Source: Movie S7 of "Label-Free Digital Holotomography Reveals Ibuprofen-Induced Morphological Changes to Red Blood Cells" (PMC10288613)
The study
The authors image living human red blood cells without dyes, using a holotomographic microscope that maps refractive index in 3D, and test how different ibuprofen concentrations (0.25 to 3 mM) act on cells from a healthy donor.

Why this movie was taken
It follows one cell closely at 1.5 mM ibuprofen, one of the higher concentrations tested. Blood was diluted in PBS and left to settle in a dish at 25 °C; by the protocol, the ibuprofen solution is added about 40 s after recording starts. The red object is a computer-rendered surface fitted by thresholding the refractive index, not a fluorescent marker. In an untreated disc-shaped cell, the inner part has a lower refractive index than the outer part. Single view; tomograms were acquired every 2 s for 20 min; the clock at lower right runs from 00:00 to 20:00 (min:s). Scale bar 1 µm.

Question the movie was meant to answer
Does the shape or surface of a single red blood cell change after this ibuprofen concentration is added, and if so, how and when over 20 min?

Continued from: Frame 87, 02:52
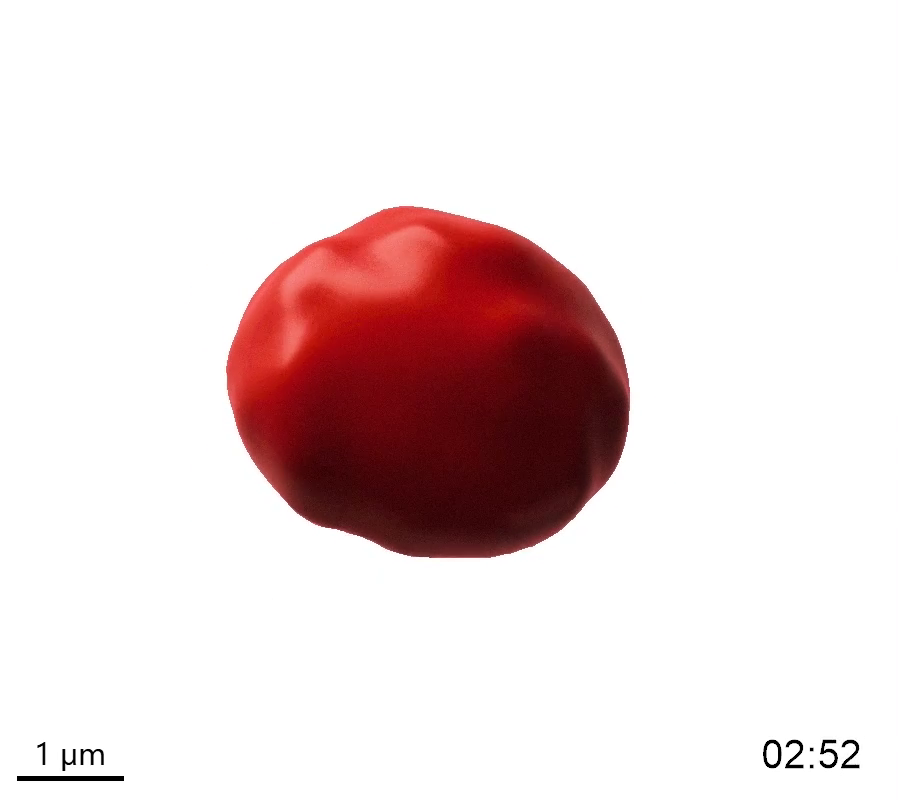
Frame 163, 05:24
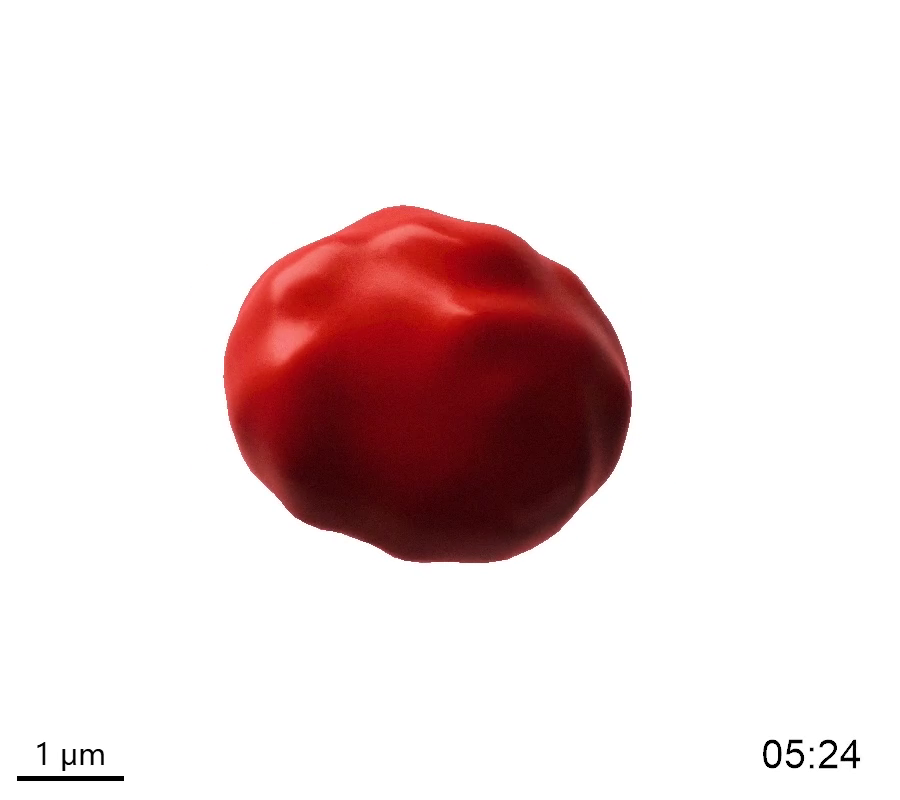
The echinocyte becomes slowly bumpier while its body stays close to 3.8 by 3.3 µm, so curvature is changing locally without further rounding. On the shoulder, a bump stands out more from about 03:20 as the flank facing the face steepens and shades. Near 04:08 the cell margin beyond the shoulder begins to bulge, and by 04:32 the face ridge has a sharp crest joined to the shoulder by a raised arm. This crest lasts through 05:24, unlike the brief one at 01:36, and by then the margin carries two low bumps.

The slow pace suggests that, after the fast drug response, the spectrin network is probably relaxing and letting the bilayer gather its outer-leaflet excess into more distinct bumps. Slight water loss could also free membrane for bumps, but the outline does not shrink; a small roll may contribute. The smoothing at 01:04 therefore now looks like a temporary rearrangement rather than a lasting step toward a sphero-echinocyte.

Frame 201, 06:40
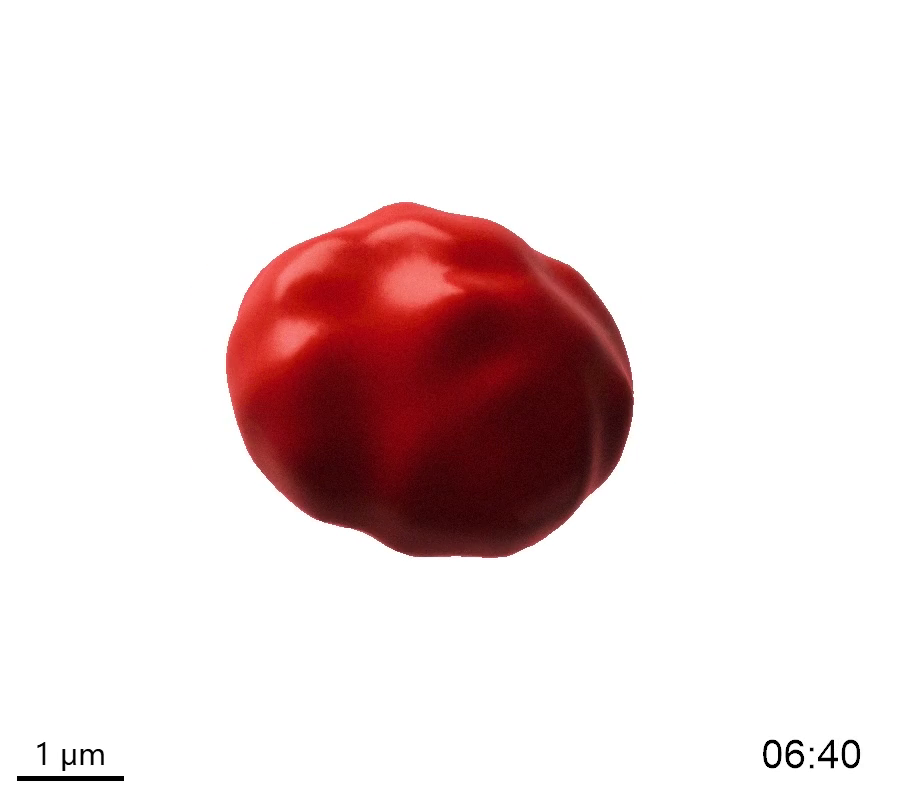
The echinocyte extends its bumps onto the part of its face that had stayed smooth, while its body remains near 3.8 by 3.3 µm. The sharp face crest rounds into a broader knob, mostly between 06:00 and 06:16. Beyond it, a faint oblique ridge begins to show around 05:52; by 06:28 it is distinct, with a hollow separating it from the knob, and both persist at 06:40. A second shallow hollow forms toward the neighbouring edge from about 06:00, dividing the once-continuous face. The shoulder bumps stay in place, so a whole-cell roll explains this poorly.

The bilayer is probably still spreading its outer-leaflet excess into more regularly spaced bumps as the spectrin network slowly yields, closer to the all-over relief of a more advanced echinocyte. Ongoing drug exchange or slight water loss could contribute. The edge indentation deepens and shallows repeatedly, so I read no trend there. The cell shows no spicule drawn out to a point, no vesicle and no recovery.

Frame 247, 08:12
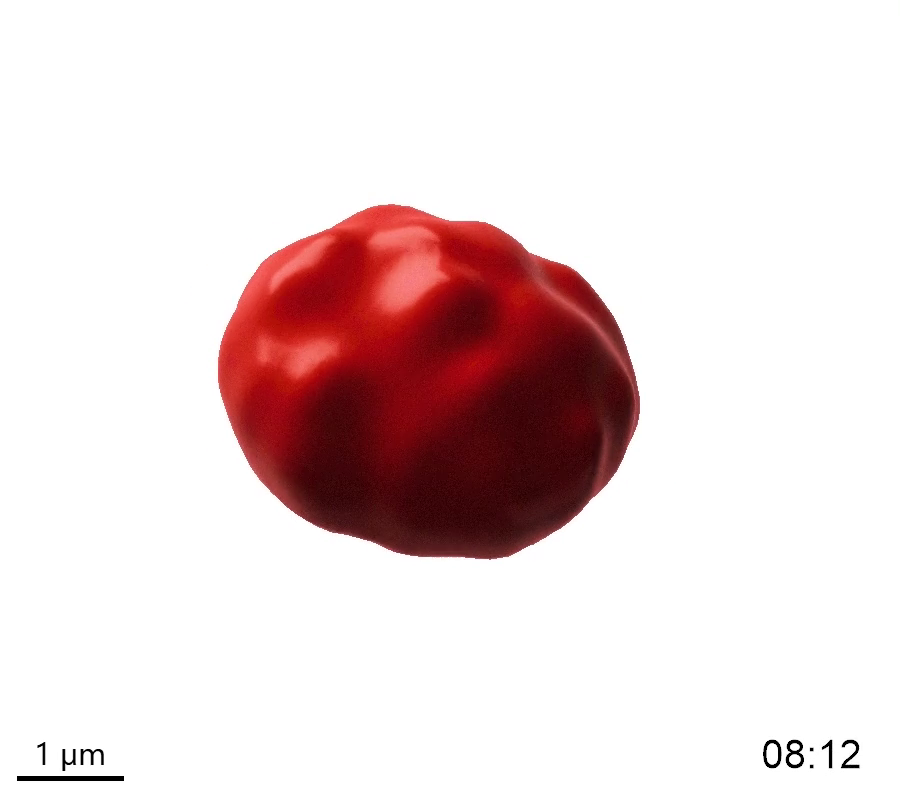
The echinocyte continues its slow crenation: existing bumps become better separated and the relief grows stronger. The face knob rounds up and its far flank steepens, most clearly from 07:28, so the groove between it and the oblique ridge is better defined and the ridge gains a sharper crest. Bumps on the shoulder also stand out more, and a faint new bump near the far edge shows by 07:56 and persists at 08:12. The long axis gains about 0.1 µm, to 4.0 µm, and much of this comes in the last 4 s as a bulge appears at the far end of the outline, so I do not read it as swelling.

Because crests and grooves sharpen together, the bilayer is probably concentrating its outer-leaflet excess into narrower outward bumps, with the spectrin network limiting their size and spacing. Slow drug exchange or slight water loss could add to this, and a small roll may shift some features. The persistence of the oblique ridge supports treating its appearance near 06:28 as lasting remodelling rather than flicker. The cell still shows no pointed spicule, vesicle or recovery.

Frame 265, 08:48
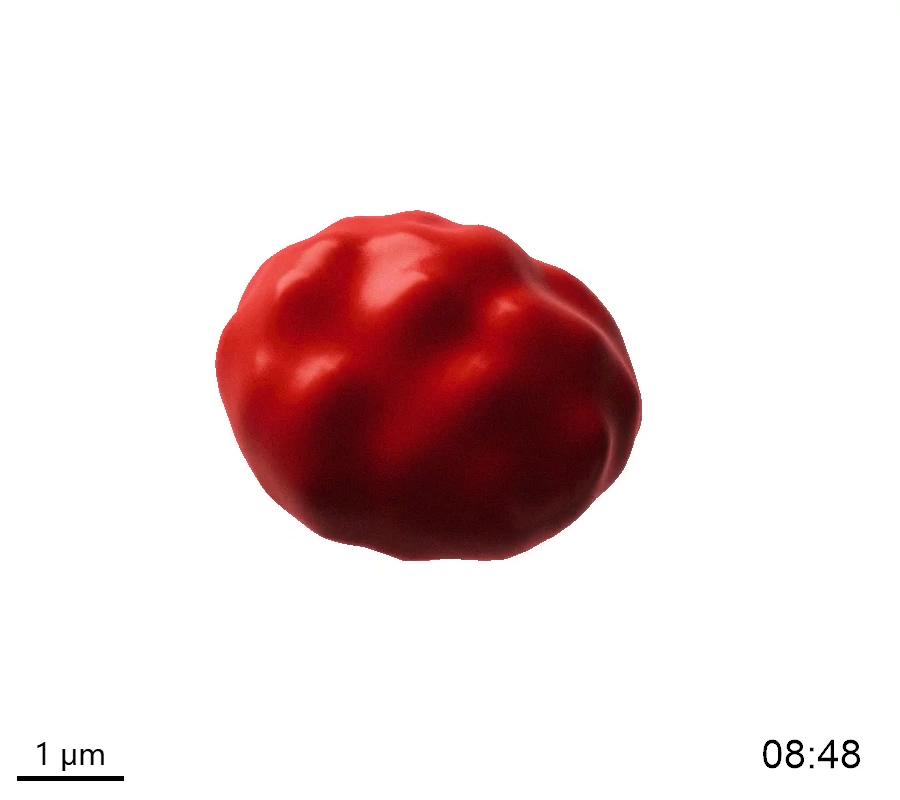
The echinocyte divides its relief into finer bumps while its body stays near 4.0 by 3.3 µm, so crenation continues without further rounding. A new small knob rises at the end of the groove beside the face knob: it is faint at 08:16–08:24, distinct by 08:32 and still present at 08:48. The oblique ridge sharpens over the same period. From 08:36 the margin above the face knob rearranges: its tall bump sinks step by step until it is gone by 08:48, the notch beside it largely fills, and a smaller bump begins to rise nearby.

Growth of bumps as a neighbour falls suggests that the bilayer is moving area between adjacent sites, probably toward smaller, more closely spaced outward curves that the spectrin network can support. The steady fall over four successive time points is much larger than flicker, and its 12–16 s pace is quick beside the surrounding minutes of slow crenation, as if one local arrangement gave way to another. A slight roll could lower the marginal bump, but would not easily create a knob between features that barely move. The cell shows no pointed spicule, vesicle or recovery.

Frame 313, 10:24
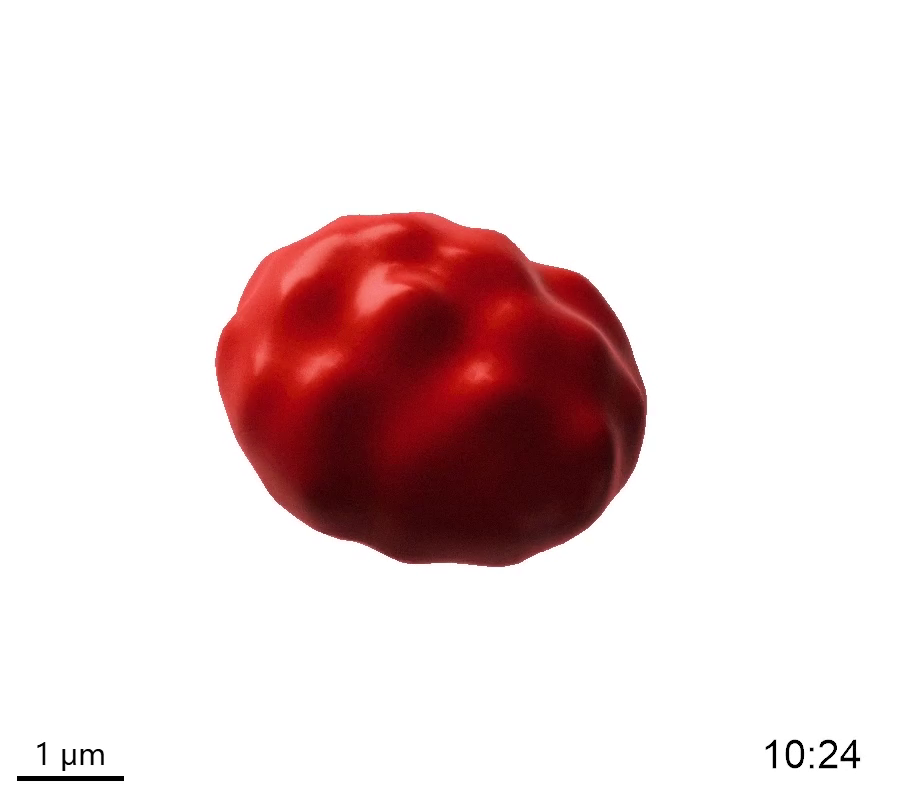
The echinocyte keeps dividing broad bumps into smaller ones as its long axis reaches about 4.1 µm at an unchanged breadth near 3.3 µm. The face knob, which had run up toward the margin, is furrowed by 09:04. From about 09:20 it is two bumps separated by a groove, and they remain separate at 10:24. Its flank toward the oblique ridge stays steep, and the ridge's crest narrows into a compact knob. At the far shoulder, the notch in the margin deepens and the bump beyond it stands out more, mainly from 09:28.

Splitting without overall rounding suggests that the bilayer is still packing its outer-leaflet excess into tighter curves, at a spacing probably set by the spectrin network. The small knob from 08:48 sharpens until about 09:36, then sinks, so I was too quick to imply lasting growth there. In the last step, from 10:20 to 10:24, the bulge at the far end of the outline and its neighbouring indentation disappear together and that end becomes evenly rounded. Such a sudden loss could be a local membrane rearrangement, a slight roll or a reconstruction change. The cell shows no pointed spicule, vesicle or recovery.

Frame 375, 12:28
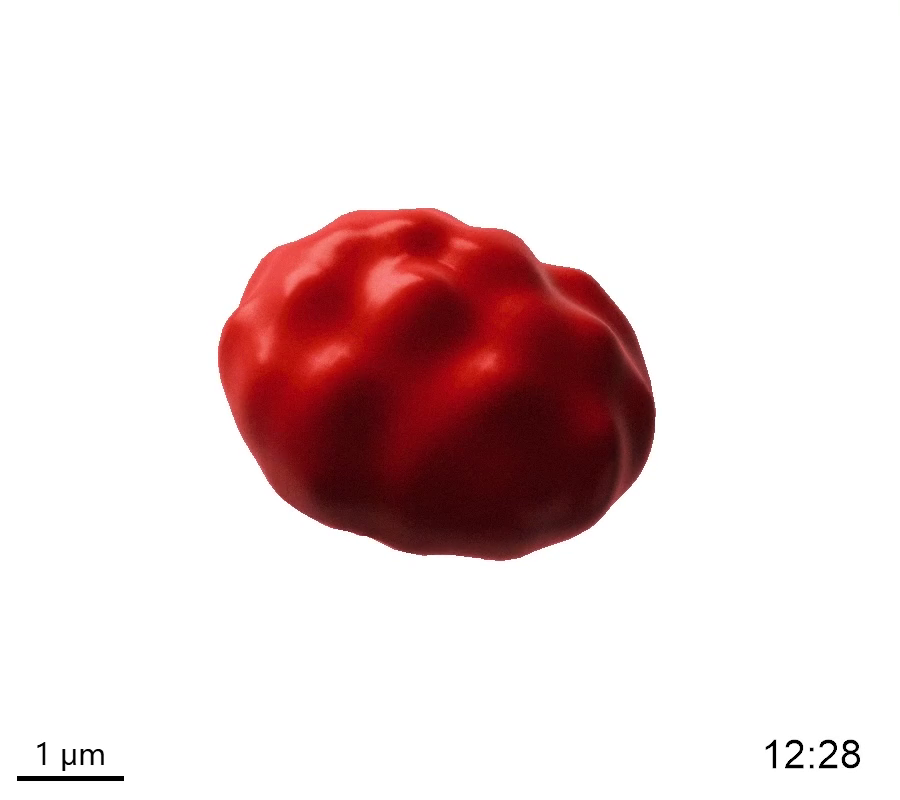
The echinocyte enters a second plateau: over these two minutes it largely keeps the bumpy relief it had built by 10:24, with no clear new splitting or growth of bumps. Its body stays near 4.1 by 3.3 µm, and the face knob, oblique ridge and shoulder bumps keep their spacing, while the whole cell drifts by less than 0.1 µm. The end of the outline that lost its bulge at 10:24 stays rounded, so that change was lasting rather than a flicker. The small knob first seen near 08:48 comes and goes, and the lower margin's undulations also vary.

This stability suggests that the bilayer's outer-leaflet excess and the spectrin network's resistance are again close to balance, now with finer bumps than at 01:16. The slow lengthening of the previous minutes has stopped together with the crenation, so part of that length was probably bumps rising at the ends of the cell rather than swelling of the body. Ibuprofen's effect is probably sustained by drug remaining in the bath. The cell shows no recovery, visible vesicle or pointed spicule.

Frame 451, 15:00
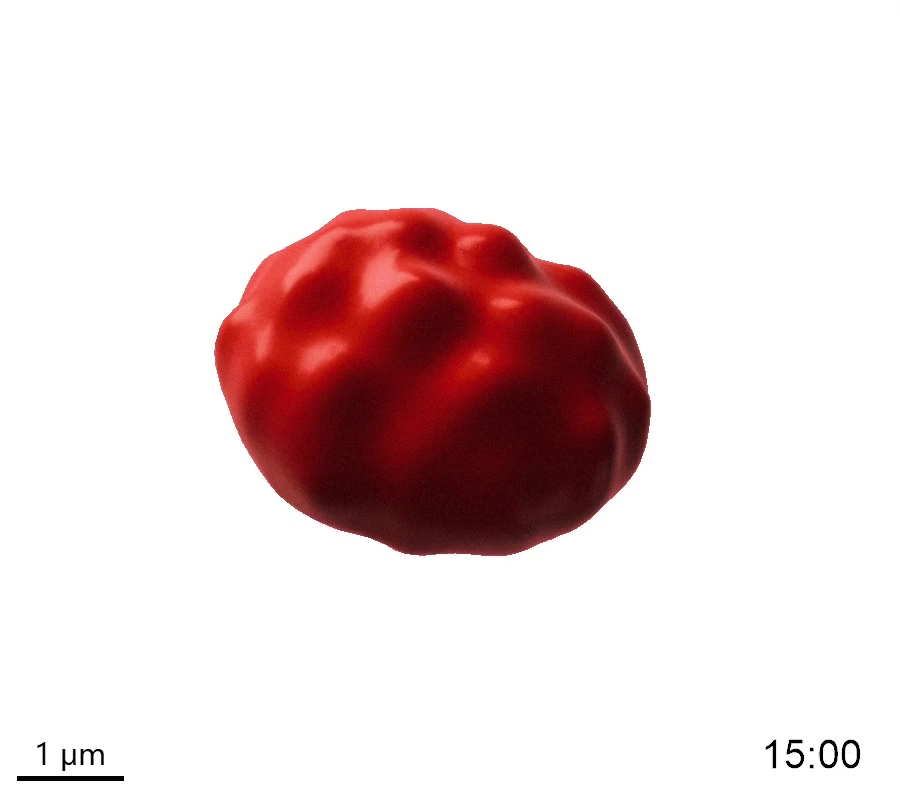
The echinocyte stays in its second plateau, with one local exception: a small knob between the face knob and the far edge becomes better defined and stays. Only a faint swelling at 12:28, it is distinct by 12:56, and from about 13:20 it joins a raised crest running toward that edge, an arrangement still present at 15:00. It is probably the same site as the knob that came and went after 08:48, now in a longer-lived state. The neighbouring face knob and oblique ridge barely move, so a roll explains this poorly. A smaller bump nearer the margin sharpens and fades repeatedly, so I read no trend there.

The body remains about 4.1 by 3.3 µm. The membrane is therefore probably trading small amounts of area between neighbouring bumps, within an overall form set by the drug-induced leaflet imbalance and the spectrin network. More than 14 minutes after ibuprofen was due, the cell shows no recovery, swelling, visible vesicle or pointed spicule.

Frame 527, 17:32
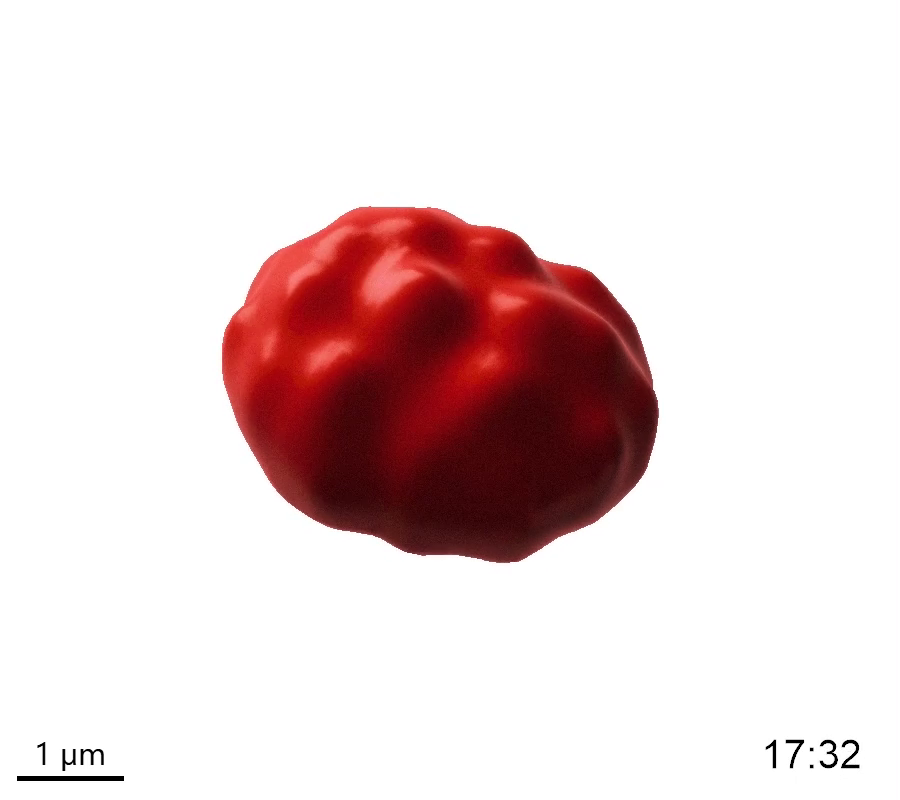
The echinocyte holds its second plateau for another two and a half minutes, with only one small lasting change in its relief. On the lower margin, opposite the shoulder, the nearly flat contour at 15:00 gives way by 15:28 to a low, blunt bump that is still present at 17:32. Undulations there came and went earlier, so this may be a longer-lived state of a fluctuating site rather than new growth. The face knob, oblique ridge and the small knob with its raised crest keep their spacing, while the body stays near 4.1 by 3.3 µm and drifts by less than 0.1 µm, mostly after 16:40.

The spectrin network probably now holds the main bumps in place, leaving the bilayer to shift only small amounts of area between neighbouring sites. Nearly 17 minutes after ibuprofen was due, the cell has neither recovered toward a disc nor visibly progressed to a smooth sphere, pointed spicules or vesicle release, which suggests a sustained, stable leaflet imbalance.

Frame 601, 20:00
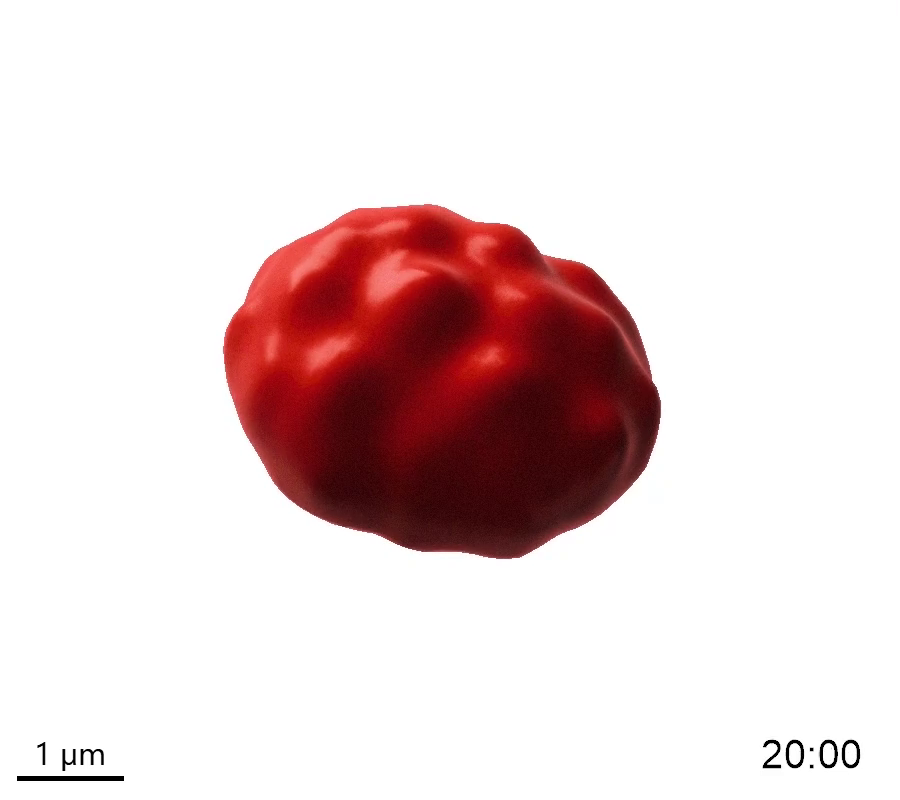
The cell ends the movie as a stable, finely crenated echinocyte. From 17:32 to 20:00 the body stays near 4.1 by 3.3 µm, and the face knob, oblique ridge and shoulder bumps keep their places. The low bump on the lower margin also holds its height, within flicker, so what rose there near 15:28 has lasted. A shoulder bump looks sharper only at 20:00, within flicker.

Over the whole movie, disc-to-echinocyte conversion takes about 12 s, followed by minutes of finer crenation and a plateau from about 10:24. This fits rapid outer-leaflet expansion by ibuprofen, then slow adjustment between bilayer and spectrin network, though this movie alone cannot exclude pH or osmotic effects of the added solution. The long axis grew from about 3.7 to 4.1 µm, but only between about 01:16 and 10:00, in step with the growing relief, and not during the plateau. Bumps rising at the ends and slow relaxation therefore explain it better than continuing swelling, although tilt could contribute. Without washout in this movie, reversibility remains untested for this cell.

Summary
A red cell keeps its biconcave shape by balancing bilayer curvature, spectrin elasticity and cell volume. This cell stayed a smooth discocyte until 00:36, shifted at 00:40 when ibuprofen was due, and was a lobed, crenated disc without its open dimple by 00:44. By 00:52 it was a rounded, knobbly echinocyte. Its surface smoothed by 01:04, then stayed weakly bumpy for minutes. From about 03:20 to 10:24 broad bumps divided and new ones appeared on the face. This finer relief then largely persisted to 20:00, with only a few sites still changing.

The direction fits the bilayer-couple model: anionic amphipaths are known to turn discs into echinocytes (PMC6474605), so ibuprofen probably expands the outer leaflet within seconds, and spectrin limits the size of the resulting bumps. Slower adjustment between bilayer and skeleton could then refine them. The movie shows shape, not drug, leaflets or spectrin, so this mechanism is inferred. No recovery, pointed spicule or visible vesicle appeared.

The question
Yes: both shape and surface change. The cell goes from smooth disc (00:00–00:36) to crenated disc (00:44) and rounded echinocyte (00:48–00:52), then becomes more finely bumpy by 08:48–10:24 and remains so at 20:00. The movie answers how and when clearly for this cell. It only partly answers whether ibuprofen is the cause: the addition is not visible and there is no vehicle control, so pH, osmotic or mixing effects remain possible. The paper's companion recordings help. In one with the same timing, probably this cell's own field, all 12 measured cells crenate together at 00:44–00:48 and none recovers. In two others, probably at lower doses, cells also crenate within seconds, but many return to smooth, dimpled discs within about 5–10 min with no visible washout. The persistence here therefore seems to depend on dose; the first seconds are less specific.

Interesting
First, crenation has two speeds: disc loss within about 12 s, then bump refinement over minutes. Several cells in the companion field also become bumpier over minutes, so this is not peculiar to one cell. It could separate drug insertion from skeletal relaxation or slow drug crossing between leaflets. I am confident of the timing, but not of the cause. Faster imaging, vehicle controls and cells with stiffened spectrin (for example, diamide-treated) would test it.

Second, slow crenation is punctuated by quick local switches: a marginal bump is lost over 08:36–08:48, an end bulge vanishes between 10:20 and 10:24, and a lower-margin bump that stood out before 10:24 returns at 15:04–15:24 and stays. Membrane sites may flip between stable arrangements and keep a memory of place, perhaps through local skeletal weakness or anchoring. I am moderately sure, since roll or reconstruction may contribute, most of all at 10:24. Washing the drug out and re-adding it to a tracked cell would test this.

Third, the long axis grows from about 3.7 µm at 01:16 to 4.1 µm by about 10:00, then stops as the relief stops growing. Bumps at the ends or skeletal relaxation fit this better than swelling; cells in the companion field show little overall growth. My confidence is modest: this is one projected threshold surface, and the initial disc measures only about 4.8 µm against about 7 µm for discs in the companion field, so its absolute sizes may be too small. Volume and haemoglobin mass from the full tomograms, at several thresholds, would settle it.

